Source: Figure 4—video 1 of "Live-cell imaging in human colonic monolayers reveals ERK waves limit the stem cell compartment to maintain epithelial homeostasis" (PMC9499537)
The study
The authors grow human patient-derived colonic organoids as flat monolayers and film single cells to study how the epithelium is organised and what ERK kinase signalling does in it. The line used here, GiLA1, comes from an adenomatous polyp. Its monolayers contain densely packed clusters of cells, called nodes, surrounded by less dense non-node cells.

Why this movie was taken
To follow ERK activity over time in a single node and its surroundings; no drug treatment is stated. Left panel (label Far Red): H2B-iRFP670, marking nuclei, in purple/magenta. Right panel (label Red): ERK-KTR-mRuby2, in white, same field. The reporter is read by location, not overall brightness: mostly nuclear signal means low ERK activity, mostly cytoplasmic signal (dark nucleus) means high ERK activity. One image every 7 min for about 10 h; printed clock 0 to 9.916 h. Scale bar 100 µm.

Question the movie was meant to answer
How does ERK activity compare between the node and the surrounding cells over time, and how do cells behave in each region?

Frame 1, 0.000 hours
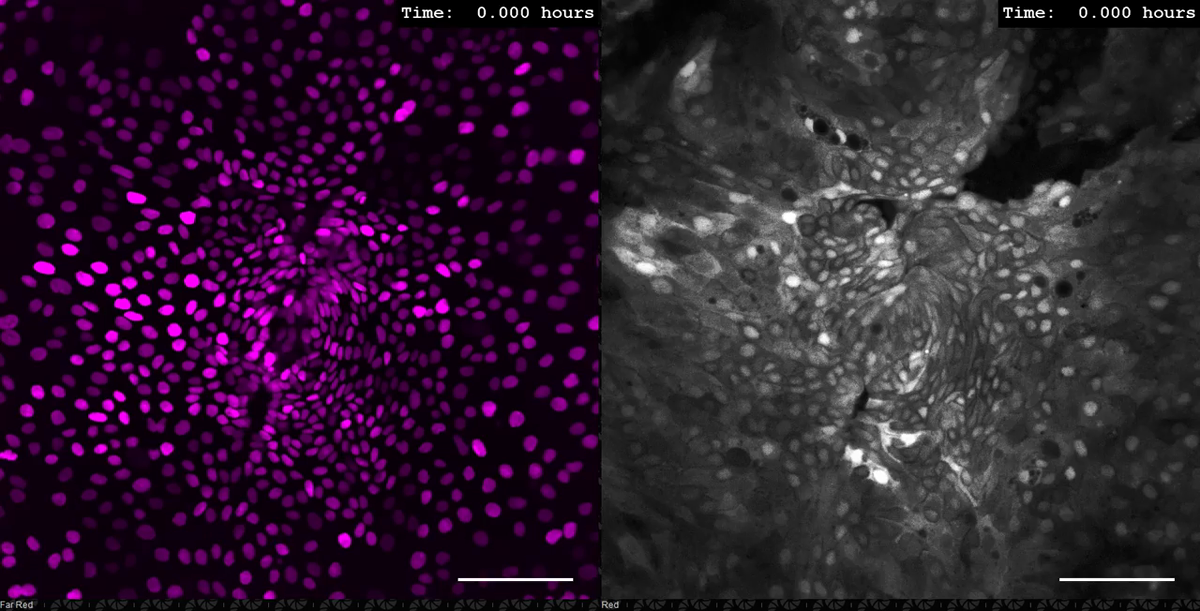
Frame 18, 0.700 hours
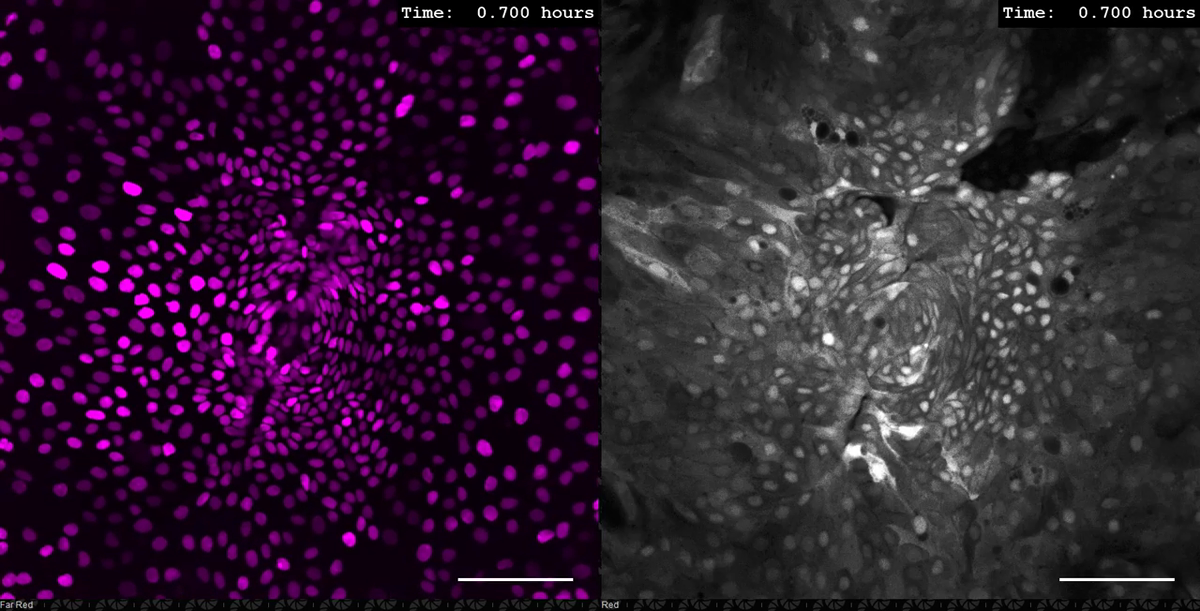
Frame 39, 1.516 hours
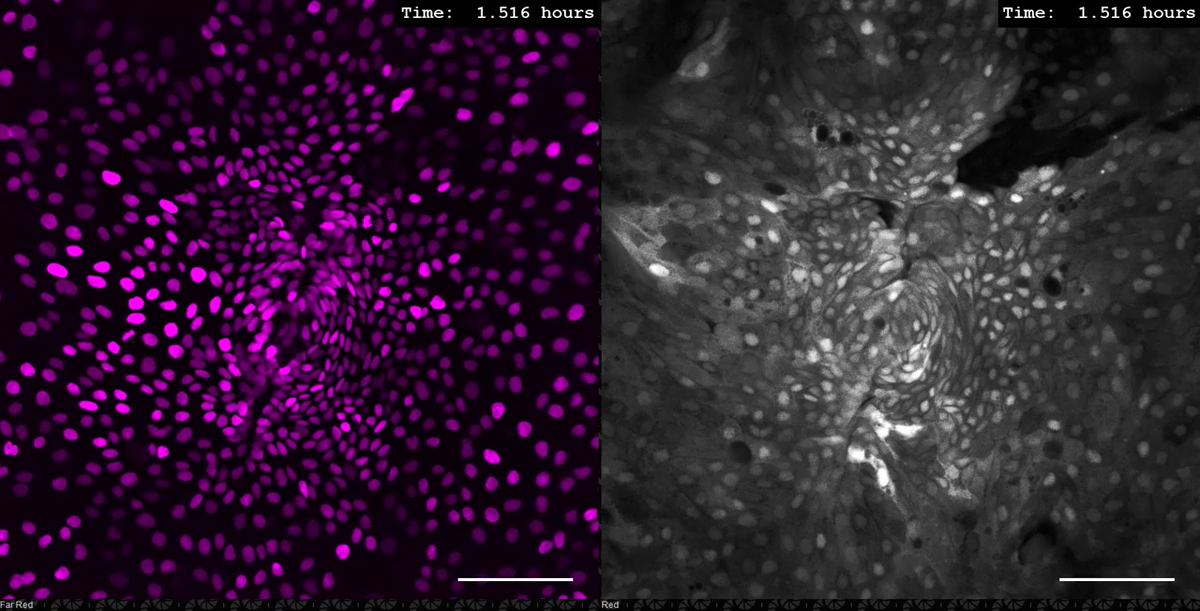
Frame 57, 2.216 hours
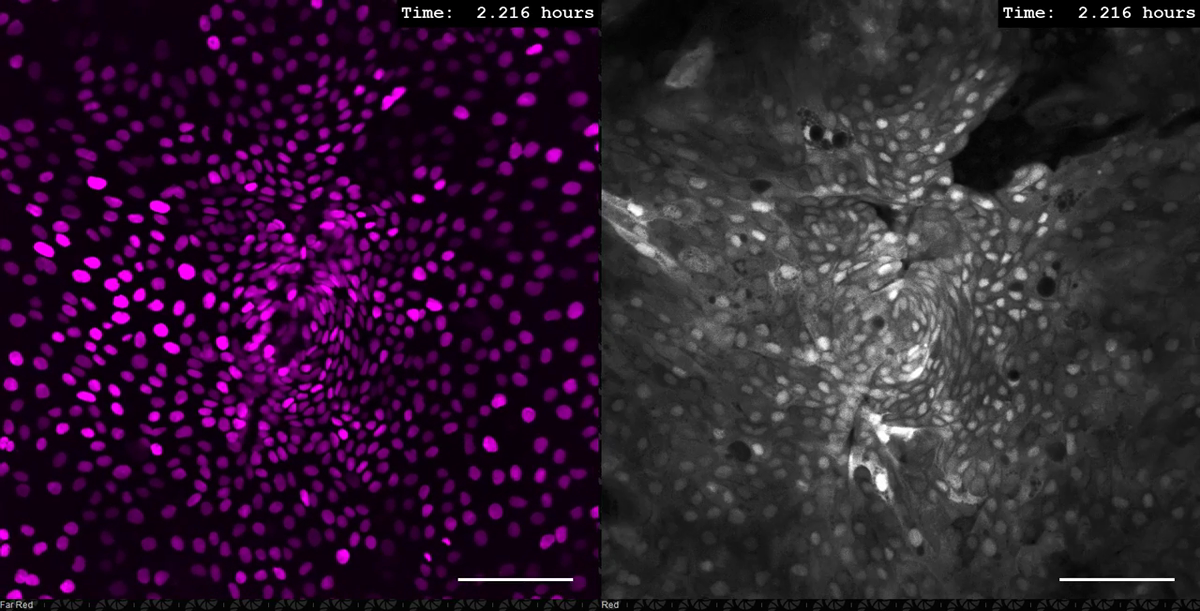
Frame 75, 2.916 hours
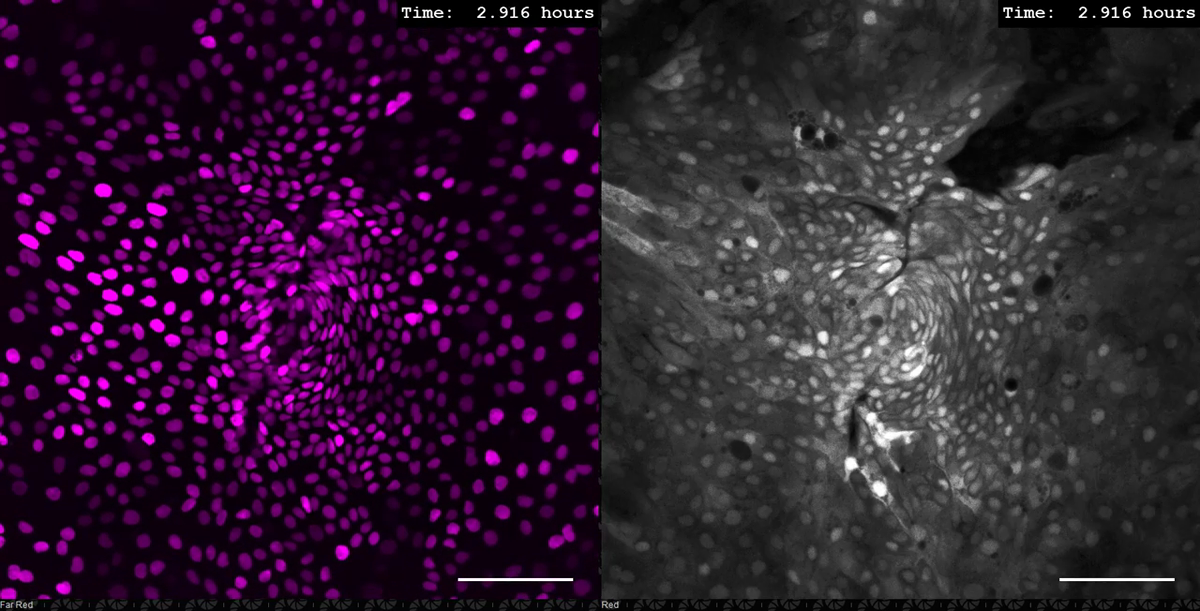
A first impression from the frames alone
The left surround seems to fill with cells as its ERK activity quietens, so local density rather than node identity may set ERK. Seen: at 0 h the left surround has clustered nuclei with wide spaces between them and many level or dark KTR nuclei. By 8-10 h nuclei are spread more evenly and look closer together there, and most are KTR-bright. Left-surround nuclei repeatedly drift outward while the core stays nearly fixed. Established: crowding lowers ERK in several epithelia. Inference: cells leaving the node flank may carry a low-ERK, crowded state outward, so the low-ERK domain would grow by redistribution of cells. The notes treat the drift and the loss of ERK activity separately. Brighter H2B late in the movie could exaggerate the apparent filling.

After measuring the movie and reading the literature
Flank fills and quietens; link to density weak
In one film, the left flank of a crowded node of human colon polyp cells gained about half as many nuclei again while its ERK signalling quietened, but across 46 tracked flank cells those that became more crowded were not those that quietened more, and what caused either change is untested.

The first reader described the left flank correctly. The proposed cause fails its own test in this field, but only as the main driver, and nothing here tests cause directly: there is one field, no perturbation, no counted divisions and no identified wave source.

The flank fills. Far-left nuclei rise from about 50 to 76 in ten hours, and late H2B brightening does not explain it. Over the same time the nuclear/cytoplasmic reporter ratio rises from 1.08 to 1.44, which means lower ERK. The change survives background subtraction, and the same pipeline registers the ERK jump after PMA. Tracked cells cross outward 56 times and inward 21 times.

The reader's refuting test was whether a cell's density change predicts its ERK. In 46 far-left cells it does not (rho -0.03). Outside the core it adds nothing after starting ERK and density. The static relation predicts +0.08 of the +0.31 change, and density does not predict ERK about an hour later. Cells that began ERK-high elsewhere quietened alike with (n=36) and without (n=27) crowding, although regression to the mean contributes.

Several measurements go the other way. Across all 531 tracked cells density and ERK changes correlate weakly (rho 0.18), and near the right of the node more strongly (0.34, n=60). Left x-bin averages co-vary strongly without a clear order. Weak coupling is real. Cell replacement also contributes: 45 of 66 tracked cells ending in the flank were newcomers, already somewhat quieter, though the 21 residents quietened too.

The movie fits part of the source paper's own mechanism. High ERK goes with outward motion in the left flank, r up to 0.46, or 0.34 without global motion, and the paper plots a similar correlation. The lead of ERK over motion is not firm after detrending. Within cells, low ERK, not high, goes before higher density, which does not fit a simple wave-then-fill sequence at that lag. I therefore hold the wave account at about 45%.

The density link repeats in 0 of 2 other testable movies; both are blurrier and slower, yet in both mean cell number and nuclear ratio rose together. The heat-map movie is the same field and adds no independent support. A slow or threshold effect of crowding, as known across MDCK plating densities, is not excluded.

The paper reports the spatial contrast but, in what was read, not this time course or a density test. The result is a modest correction, mostly of a known kind.

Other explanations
(1) Local density sets ERK (first reader): about 15% as main driver. AGAINST: far-left density change does not predict ERK change (rho -0.03, p 0.83, n=46); outside the core its partial effect is t=0.2 after starting ERK and density (n about 410); the static slope predicts +0.08 of +0.31 in the far left (n=45); density does not predict ERK 0.93 h later (r 0.004, tile-bootstrap CI -0.054 to 0.046, 485 cells). Split-half reliability 0.97 and 0.94, so noise is not the reason. FOR: static rho 0.16-0.33; raw change-change rho 0.18 for all 531 cells (p 0.00003) and 0.18 outside the core (p 0.0002); right-near rho 0.34 (p 0.008, n=60); the most-crowding quintile quietened by 0.19 and the thinning quintile by 0.004; within-cell r 0.165 at zero lag; in left x-bins density and n/c co-vary at 0.66 raw, 0.19 detrended, near-symmetric in time, so at this level no order is seen. Weak same-time coupling is therefore real here.
(2) Cells carry a low-ERK state outward: about 20%, a contributor. For: 45 of 66 tracked cells ending in the far left came from elsewhere, already quieter (early log n/c 0.37 vs residents 0.26). Against: the 21 residents quietened too (0.26 to 0.56) and newcomers further (0.37 to 0.53).
(3) Start-of-imaging or handling transient alone: about 15%. For: decline mostly early; top-left box starts at 1.085 and fluctuates after. Against: left decline is larger and lasts to 10 h.
(4) Display or brightness artefact: under 5%.

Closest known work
PMC9499537 (source; opened) is nearest: same field; ERK waves instruct movement and non-node ERK is higher. It pools over time. PMC5148048 (opened): high plating density suppresses ERK in MDCK cells, even with active Ras or Raf; same direction as the first reader's idea, but it compares plated densities and not flow-driven changes within one monolayer. What is left as new is only this: in one field, single-cell density change over 10 h explains little of the ERK change. Abstract only, not opened: PMC8548211 (EGFR ligands carry ERK waves in migration), PMC10530101 (Piezo1 links stretch to EGFR-ERK), PMC5988836 (ERK modes in intestinal epithelium), PMC11308913 (apoptosis-induced ERK waves in MCF10A).

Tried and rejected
First segmentation split large nuclei and missed core nuclei; replaced. Phase-correlation drift was not used as stage drift, because it is likely dominated by the moving core (inference); median cell motion was subtracted instead. 4x4 tiles in the main movie: rho +0.27, p 0.31, n=16, undecided. The static density-ERK relation did not transfer: in Fig 6 video 1 and the PMA movie it is weakly opposite, in Fig 6 video 2 near zero (blurred, heaped nodes). Density measured around tracked bottom cells rose (24.9 to 29.3) though the bottom box count did not, so "bottom quietened at constant density" is withdrawn for tracked cells. My earlier claim that ERK leads density is narrowed: seen within cells, not in the x-bin averages. Not run: division counts, hand-checked tracks, a search for wave sources.

